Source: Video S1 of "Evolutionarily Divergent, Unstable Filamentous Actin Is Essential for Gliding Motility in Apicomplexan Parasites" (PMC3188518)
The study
The authors compare parasite actins with conventional actins, change residues of Toxoplasma gondii actin (TgACTI) to those found in mammalian muscle actin, and test what expressing these versions does to the parasite, including its gliding motility (actin-dependent movement over a surface).

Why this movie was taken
It is the control for the strains expressing altered actins. The parasites are T. gondii tachyzoites (RH strain) that keep their own actin gene and carry a second, unaltered copy fused to a degradation domain (DD-wild type). The fusion protein accumulates only when the compound Shield-1 is present; here Shield-1 was given for 40 h. Parasites were then placed in Ringer's solution on uncoated glass coverslips, without host cells. Single greyscale panel; no fluorescent marker is described for this movie and the illumination mode is not stated. One frame per second for 60 s. No clock or scale bar is visible in the frames supplied.

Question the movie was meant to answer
How do parasites expressing the extra wild-type actin move on glass, in path, speed and continuity?

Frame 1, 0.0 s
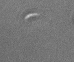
The single cell here is a *Toxoplasma* tachyzoite, a crescent-shaped parasite that crawls without cilia or shape change. From other work, its apical micronemes secrete adhesins such as MIC2 that grip the substrate. Beneath the plasma membrane, myosin A, anchored to the inner membrane complex, pushes actin filaments and their linked adhesins rearward, so the cell moves forward. TgACTI filaments are short and unstable, and gliding depends on their turnover: blocking polymerisation stops it, while over-stabilising filaments disturbs it. The experiment asks whether more stable, muscle-like actin upsets that balance. This control tests whether Shield-1 and extra DD-tagged wild-type actin, alongside the native copy, leave gliding intact.

The parasite appears to lie lengthwise on or near the glass, its whole arc in view with one side concave, and it is intact and elongated rather than rounded up. That fixed curvature comes from the subpellicular microtubules and inner membrane complex. On glass, tachyzoites typically glide in circles or helices, or twirl upright on the posterior end; this flat posture would suit the first two. One end tapers more faintly, but I can't tell apical from posterior, and one frame can't show whether the motor is engaged. The direction of travel should settle polarity, since gliding tachyzoites lead with the apical end.

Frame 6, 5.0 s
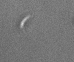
The tachyzoite is gliding, so its actin–myosin motor is probably engaged and coupled to adhesins gripping the glass. The cell slides lengthwise along its own arc, concave side inward, and has turned about 40° counterclockwise as viewed. Passive drift would not be expected to steer it along its own curve, nor is there obvious bending that could push it. The leading end is the brighter one, so that is the apical end and the fainter tapered tip is posterior, which resolves the polarity left open earlier.

The path fits the start of a circular glide: in other work circular gliding is counterclockwise, while helical gliding follows clockwise arcs and flips the cell (PMC3906025). There is no rolling flip of the crescent here, but the arc is still short.

It advances roughly 0.7 body lengths in 5 s, near 1 µm/s assuming a 7 µm cell. Pace is uneven: a quick first second, almost a pause in the next, then acceleration. Probably adhesion or force transmission fluctuates, though I can't tell which.

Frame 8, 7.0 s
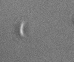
The actin–myosin motor is now driving the tachyzoite forward without a visible pause. The parasite advances about 0.6 body lengths in 2 s, near 2.1 µm/s with the same assumed 7 µm length, roughly twice its average over the first 5 s. The second step is somewhat longer than the first, so the earlier hesitation looks like a brief lapse. Adhesion along the cell has probably become more evenly engaged, but adhesins and filaments are not visible here.

The apical end keeps leading and the posterior follows over ground the body has just crossed, while the cell turns another 30° or so counterclockwise. Its path bends about as tightly as its body, as expected if force is directed along a stiff, curved cortex. This strengthens the circular-gliding reading, though only about a fifth of a turn is complete. The crescent has not flipped or lifted upright, which argues against helical gliding or twirling so far.

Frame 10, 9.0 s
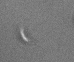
The tachyzoite is still gliding, but its propulsion varies from second to second. It advances roughly 0.3 body lengths in the first second and less than half that in the next, about 2 then 1 µm/s if the cell is 7 µm long. This corrects the earlier reading of the hesitation as one brief lapse: force output seems to fluctuate repeatedly. Apical and posterior ends slow together without obvious stretching, as expected of a stiff cell. The cause could be fewer engaged myosin–actin–adhesin links, or slower release of grip at the rear, where in other work adhesins are shed by proteolysis; this movie cannot separate them.

Turning slows along with advance, and the cell gains about 25–30° counterclockwise, bringing the total past a quarter turn. That coupling suits propulsion along a curved body and further supports circular gliding. The leading tip now looks narrow and sharp while the posterior is broader and fainter, perhaps because it sits slightly off the glass.

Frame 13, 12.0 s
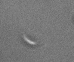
The tachyzoite is still gliding in bursts: a slow second, a faster one, then a slow one again. It advances about 0.15, 0.25 and 0.15 body lengths in successive seconds, roughly 1.1, 1.7 and 1.1 µm/s at the assumed 7 µm length. The posterior moves with the apical end and neither slips back, so even in slow phases adhesion and motor force probably remain engaged. The faster step could follow release of a trailing adhesion or recruitment of more actin–myosin links.

The cell turns another 30° counterclockwise, passing a third of a circle, and stays flat. Turning rises and falls with advance, about 8°, 12° and 9°, as expected if the cell follows its own curvature. The posterior now tapers narrowly, while the apical end briefly broadened during the faster step; these end shapes probably reflect slight tilt or motion blur, weakening my cue for a lifted posterior.

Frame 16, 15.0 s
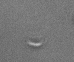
The tachyzoite keeps gliding apical end first, in the same slow, quick, slow rhythm, so its motor and adhesions are delivering forward force continuously but unevenly. It advances roughly 0.12, 0.23 and 0.1 body lengths in successive seconds, about 1.1 µm/s on average at the assumed 7 µm length, slightly slower than in the previous interval.

The cell turns about 5°, 12° and then 8° counterclockwise, most in the quick second, bringing the total to roughly 155°, close to half a circle. Turning per distance stays near what the body's own curvature would give, so most steering still comes with travel along the curved cell.

The posterior ends slightly outside the track the body occupied before, by less than one cell width, so it does not follow that track exactly. Perhaps the front grips more firmly while the rear skids sideways, letting the cell pivot a little as it advances; a small tilt could look similar. The crescent stays flat and unflipped, continuing to favour circular gliding.

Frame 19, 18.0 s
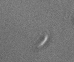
The tachyzoite's motor and adhesions now move it smoothly as well as forward: the slow, quick, slow rhythm is gone. It advances about 0.25 body lengths each second, near 1.7 µm/s at the assumed 7 µm length, with no clear lull. The bursts are therefore not a fixed cycle. They fit an irregular balance between engaged motor-adhesin links and the release of old grip, and that balance is probably more even here.

Turning roughly doubles to about 20° counterclockwise per second, taking the cell past half a circle, so faster gliding comes with faster turning. The cell also turns more per distance travelled than its own curvature would give, tightening its path. The posterior again swings slightly outside ground the body crossed two seconds earlier, supporting some sideways skid at the rear. That could help tighten the turn, though tilt remains possible.

The apical end still leads and the crescent has not flipped, further favouring circular gliding.

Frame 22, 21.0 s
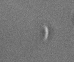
The tachyzoite keeps up the smooth propulsion of the last interval while its turning eases, so speed and steering vary partly independently. It advances about 0.2 body lengths each second with no clear lull, near 1.5 µm/s at the assumed 7 µm length. Motor force and release of old grip therefore probably remain well balanced.

The cell turns only about 10–13° counterclockwise per second, bringing the total to a little more than two-thirds of a circle. Its path has widened until it bends about as tightly as the body. The posterior now passes over, or slightly inside, ground the body covered at 18 s, so the sideways skid has largely faded. Skid easing as the path widens supports the idea that it helped tighten the earlier turn, though two intervals cannot prove it.

The cell keeps its length and curvature as it glides, so propulsion comes without visible contraction. The crescent remains unflipped, consistent with circular gliding.

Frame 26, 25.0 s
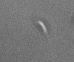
The tachyzoite stalls and then lurches forward, so the even propulsion of the last two intervals was temporary. It creeps less than 0.1 body lengths in each of the first three seconds. In the last second it jumps more than a third of a body length, roughly 2.5 µm/s at the assumed 7 µm length and at least as fast as any step so far. The pattern suits stick-slip gliding, in which a persistent grip holds the cell until it releases or enough myosin–actin–adhesin links engage. The surge does not make up the lost distance, since the interval averages only about 1 µm/s.

Turning fades and resumes with travel: about 3–5° per second during the creep, then 20–25° counterclockwise in the surge, for a total near 285°, just past three-quarters of a circle. The rear largely follows the body's earlier track. The crescent remains unflipped, consistent with circular gliding.

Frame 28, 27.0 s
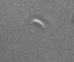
The tachyzoite keeps gliding after its lurch: it slows but does not stall again, so the motor and adhesions stay engaged. It advances about 0.14 body lengths in the first second and nearly 0.3 in the next, roughly 1 then 2 µm/s at the assumed 7 µm length. A surge is therefore not always followed by a halt, which suits irregular grip and release rather than a fixed stick-slip cycle.

Turning rises with pace, about 8° then 20° counterclockwise, for a total near seven-eighths of a circle. That is roughly what travel along the curved body would give, or slightly more.

The rear stays close to the body's earlier track, with little skid, and the crescent remains unflipped, further supporting circular gliding.

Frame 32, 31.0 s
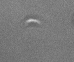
The tachyzoite winds down to a stall, so the resumed glide at 27 s lasted only a few seconds. It advances about 0.25 body lengths in the first second, then roughly 0.12, then 0.08, then makes almost no measurable progress: about 1.8, 0.9, 0.5 and near 0 µm/s at the assumed 7 µm length. This gradual loss of speed differs from the abrupt lurch at 25 s. Probably fewer myosin–actin–adhesin links are pushing, or undetached adhesions increasingly resist them; the movie cannot separate these.

The stopped cell neither drifts away nor clearly slips back, which suggests that it remains attached to the glass. It has turned about 25° counterclockwise, mostly in the first second, leaving it about 20° short of a full circle. Turning thus fades with travel, as expected if propulsion along the curved body drives most of the steering. The crescent stays flat and unflipped, so this is a pause in a circular glide rather than a visible switch to another mode.

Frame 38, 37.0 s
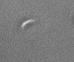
The tachyzoite stays nearly stalled for about four seconds, its longest pause so far, then resumes gliding apical end first, so the stop was reversible. From 31 to 35 s it creeps only about 0.1 body lengths in total, but it does not drift away, which fits persistent adhesion to the glass. It then advances about 0.15–0.2 body lengths in each of the last two seconds, near 1.2 µm/s at the assumed 7 µm length. This restart is gentler than the lurch at 25 s. Probably enough myosin–actin–adhesin links re-engaged or resisting adhesions let go, without a large sudden release.

The cell turns only about 8° counterclockwise during the pause, no more than its own curvature would give over that small creep, then about 10° and 15° once moving, bringing the total just past a full circle. Steering therefore still goes with travel, and there is no sign that the held cell pivots in place. The crescent remains unflipped, and renewed travel in the same direction strongly supports circular gliding.

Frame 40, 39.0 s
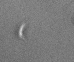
The tachyzoite accelerates out of its long pause, so the stop has left its gliding machinery able to drive it at full pace. It advances about 0.2 body lengths in the first second and roughly 0.5 in the next, near 1.4 then 3.6 µm/s at the assumed 7 µm length; the second step is clearly its fastest so far, well above the 25 s lurch. Here the pace builds from the restart and then jumps, which could reflect progressive engagement of myosin–actin–adhesin links followed by a release of grip, or staged release alone.

Turning rises with speed, about 17° and then 30° counterclockwise, taking the cell to nearly 1.2 turns. That matches travel along its own curvature, and the posterior stays close to the body's earlier track. With handedness unchanged and no flip, sustained circular gliding is now well supported.

A faint narrow line curves inward ahead of the apical end. The same faint ring borders this end in earlier frames too, so it is an optical fringe around the cell rather than a protrusion or a lifted tip.

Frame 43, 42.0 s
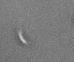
The tachyzoite stays in its circular glide but cannot hold the peak pace of its restart, so motor re-engagement did not settle into steady propulsion. It advances about 0.3 body lengths in the first second, almost stops in the next, then moves about 0.2, roughly 2.2, 0.4 and 1.4 µm/s at the assumed 7 µm length. The near-stop lasts only a second and the cell does not slip backward, so enough myosin–actin–adhesin links probably stay engaged while their number, or the resistance from old grip, fluctuates.

Turning falls and recovers with pace, about 25°, under 5°, then 13° counterclockwise, for a total just over one and a quarter turns. The posterior follows ground the body has just covered, with little skid, and the crescent stays unflipped.

A second-long halt so soon after the fastest step again suits irregular grip and release better than a motor that switches fully on.

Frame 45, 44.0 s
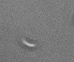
The tachyzoite surges again, this time from a second or two of ordinary gliding. It advances about 0.23 body lengths in the first second and 0.44 in the next, roughly 1.6 then 3.1 µm/s at the assumed 7 µm length, second only to the 39 s step. A long stall is therefore not needed to set up a burst. More myosin–actin–adhesin links may have engaged, or a grip that was only slowing the cell may have let go; the movie cannot tell which.

Turning again rises with pace, by about 15° then 25° counterclockwise, bringing the total to nearly 1.4 turns. The apical and posterior ends move by similar amounts, with little sign of stretching, and the rear stays on ground the body has just covered. Force thus seems well directed along the curved body even at peak speed. Circular gliding continues, with no flip.

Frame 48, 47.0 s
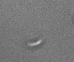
The tachyzoite drops out of its surge into slower but fairly even gliding, so peak propulsion again lasts only about a second. It advances roughly 0.2, then 0.16 body lengths in each of the next two seconds, about 1.2 µm/s on average at the assumed 7 µm length, some 40% of the peak at 44 s. It neither stalls nor slips back, so enough myosin–actin–adhesin links probably stay engaged for a steady pace once the extra push, or a sudden release of grip, is spent.

The cell turns about 18° counterclockwise in the first second, then 13° and about 10°, for a total near one and a half turns. Turning is brisk for such modest travel, more than the body's curvature alone would give, much as at 15–18 s. The rear may again slip sideways slightly early on, though it stays within a fraction of a cell width of the body's track.

The unflipped crescent continues its circular glide without clear stretching.

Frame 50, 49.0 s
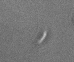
The tachyzoite surges a third time in about ten seconds, so its motor and adhesions can repeatedly return to peak propulsion from steady gliding. It advances about 0.24 body lengths in the first second and nearly 0.5 in the next, near 1.6 then 3.4 µm/s at the assumed 7 µm length, comparable to the 39 and 44 s bursts. The surges at 39, 44 and 49 s are evenly spaced, but the earlier irregular pacing means three are too few to claim a rhythm. They also fall at different points around the circle, which argues against a single patch of slippery glass and suits changing motor engagement or release of grip in the cell itself.

Turning again rises with pace, about 12° then 28° counterclockwise, for a total just over 1.6 turns. That is close to what travel along the body's own curvature would give. The rear stays close to the body's track, and the circular glide continues unflipped.

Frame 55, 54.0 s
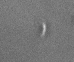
The tachyzoite falls out of its surge into slow, halting gliding, so its motor still cannot hold peak output. It advances roughly 0.17 body lengths in the first second, nearly stops in the second, moves 0.17 in the third, under 0.1 in the fourth and about 0.15 in the last. That averages about 0.8 µm/s at the assumed 7 µm length. No burst comes about five seconds after the last, weakening the idea of a regular rhythm and favouring irregular myosin-actin-adhesin engagement or grip release.

The cell turns only about 25° counterclockwise, for a total near 1.7 turns, which is less turning per distance than in the recent surges and than its own curvature would give. The posterior ends slightly inside the body's earlier track, by about half a cell width, opposite to the outward skid near 18 s. Probably the weakly gripped body slips toward its concave side, though tilt could contribute.

The apical end keeps leading and the crescent stays unflipped, so circular gliding continues.

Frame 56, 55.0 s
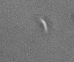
The tachyzoite surges again, accelerating from its last lull over two seconds, so slow, halting gliding has not exhausted its motor. It advances about 0.35 body lengths, near 2.5 µm/s at the assumed 7 µm length, below the 39, 44 and 49 s peaks. As after the long pause, the build-up suits progressive engagement of myosin-actin-adhesin links, though staged release of old grip could look the same. This burst comes about six seconds after the last, so the previous note dismissed a rhythm too readily; a loose one remains possible, but the early pacing was irregular.

The cell turns about 30° counterclockwise, for a total just over one and three-quarter turns. The apical end swings inward while the posterior ends outside the body's 54 s position by a little more than half a cell width, reversing the inward slip. Probably the front grips while the weakly held rear swings out, tightening the turn as near 18 s. The crescent stays unflipped in its circular glide.

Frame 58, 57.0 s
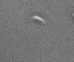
The tachyzoite holds on to its latest surge for a further second at full pace before it eases, so brisk propulsion need not collapse within a second as it did after 44 and 49 s. It advances roughly 0.35 and then 0.25 body lengths, near 2.5 then 1.8 µm/s at the assumed 7 µm length. Engaged myosin-actin-adhesin links probably fall off gradually here. A single abrupt release of grip explains the surge less well, since three brisk seconds in a row need continued force, though staged release remains possible.

The cell turns about 25° and then nearly 20° counterclockwise, slowing with its pace, for a total near 1.9 turns. It turns more per distance than its own curvature would give, while the posterior again passes slightly outside the body's earlier track, by about half a cell width or less. This repeats the pairing of rear skid with tight turning seen near 18 and 55 s and supports a gripping front with a looser rear, though tilt could contribute. The circular glide continues unflipped.

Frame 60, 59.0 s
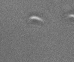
The tachyzoite's latest surge dies away, so its motor still pushes but no longer near peak output. It advances about 0.15 body lengths in the first second and then almost stops, averaging roughly 0.7 µm/s at the assumed 7 µm length. It turns about 10° counterclockwise, mostly in the first second, for a total near 1.9 turns. The outward rear skid is no longer clear.

The bright end of what is probably a second parasite pushes into view behind the first and then stays almost in place. Too little of it shows to tell its curvature or mode of movement.

Over the minute, the first cell covered about eleven body lengths, averaging near 1.3 µm/s. Extra wild-type actin is thus compatible with sustained, though uneven, circular gliding here; comparing unmodified parasites would show whether it alters the pace.

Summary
The tachyzoite glides without visible shape change. From other work, myosin A pushes short, unstable actin filaments and linked adhesins rearward, so grip on the glass becomes forward travel. Here the cell kept its apical end leading and its concave side inward, completing about 1.9 counterclockwise turns in 59 s. Its path was a rough circle almost two body lengths across.

It moved unevenly until 15 s and smoothly from 15 to 21 s, stalled, then lurched at 25 s. It wound down by 31 s and almost stopped until about 35 s, without drifting away, before restarting in the same direction. Surges followed at 39, 44, 49 and 55 s, with one-second near-stops at about 41 and 51 s, and the last surge faded by 59 s. The first turn took about 36 s, while the next 0.9 took about 23 s. Fluctuating motor engagement or release of grip could explain this unevenness. The crescent never visibly flipped or stood upright, so the cell showed only circular gliding.

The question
Partly answered. For this one parasite, path is clear: the 0, 15, 31, 47 and 59 s frames show it on opposite sides of a circle, and on the second lap it stays within about a quarter of a body length of its first track. Gliding is sustained but uneven, averaging about 1.3 µm/s, with near-stops and one-second peaks of about 3–3.6 µm/s (39, 44, 49 s). Speeds assume a 7 µm body because no scale is given. The longest pause, 31–35 s, was reversible. By contrast, a parasite expressing the altered G200S actin in the same study's Video S3 starts to circle, then makes little progress from about 17 to 41 s.

The extra wild-type actin is therefore compatible with gliding here. One cell per strain cannot give population frequencies, and without untreated parasites or visible DD-actin the movie cannot show whether the extra copy changes pace or how much accumulated.

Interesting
1. Some slow spells overlap in place on the two laps (near 31 and 59 s, and near 22 and 51–53 s), but others do not, and speeds around the two laps are uncorrelated. Fluctuation within the cell is therefore the simpler reading than sticky glass or adhesins shed on the first lap. Confidence is low from two laps. Test: map speed against position over many laps while labelling shed surface protein.

2. Turning closely followed advance, about 60° per body length, which is nearly the arc of the cell's own body. Most steering may thus come from driving a stiff crescent along itself. In the tightest turns (16–18, 55–57 s) the cell turned more than this and the posterior skidded outward by about half a cell width, as if the front gripped more firmly than the rear. Confidence is moderate, since tilt could mimic the skid. Test: image contact by interference reflection, or map traction forces.

3. Most surges were brief: those at 39, 44 and 49 s decayed within a second or two, while that at 55–57 s held for three. Brief bursts suit release of grip, longer ones continued motor engagement. Confidence is low at one frame per second. Test: fast imaging with labelled adhesins and an actin reporter.

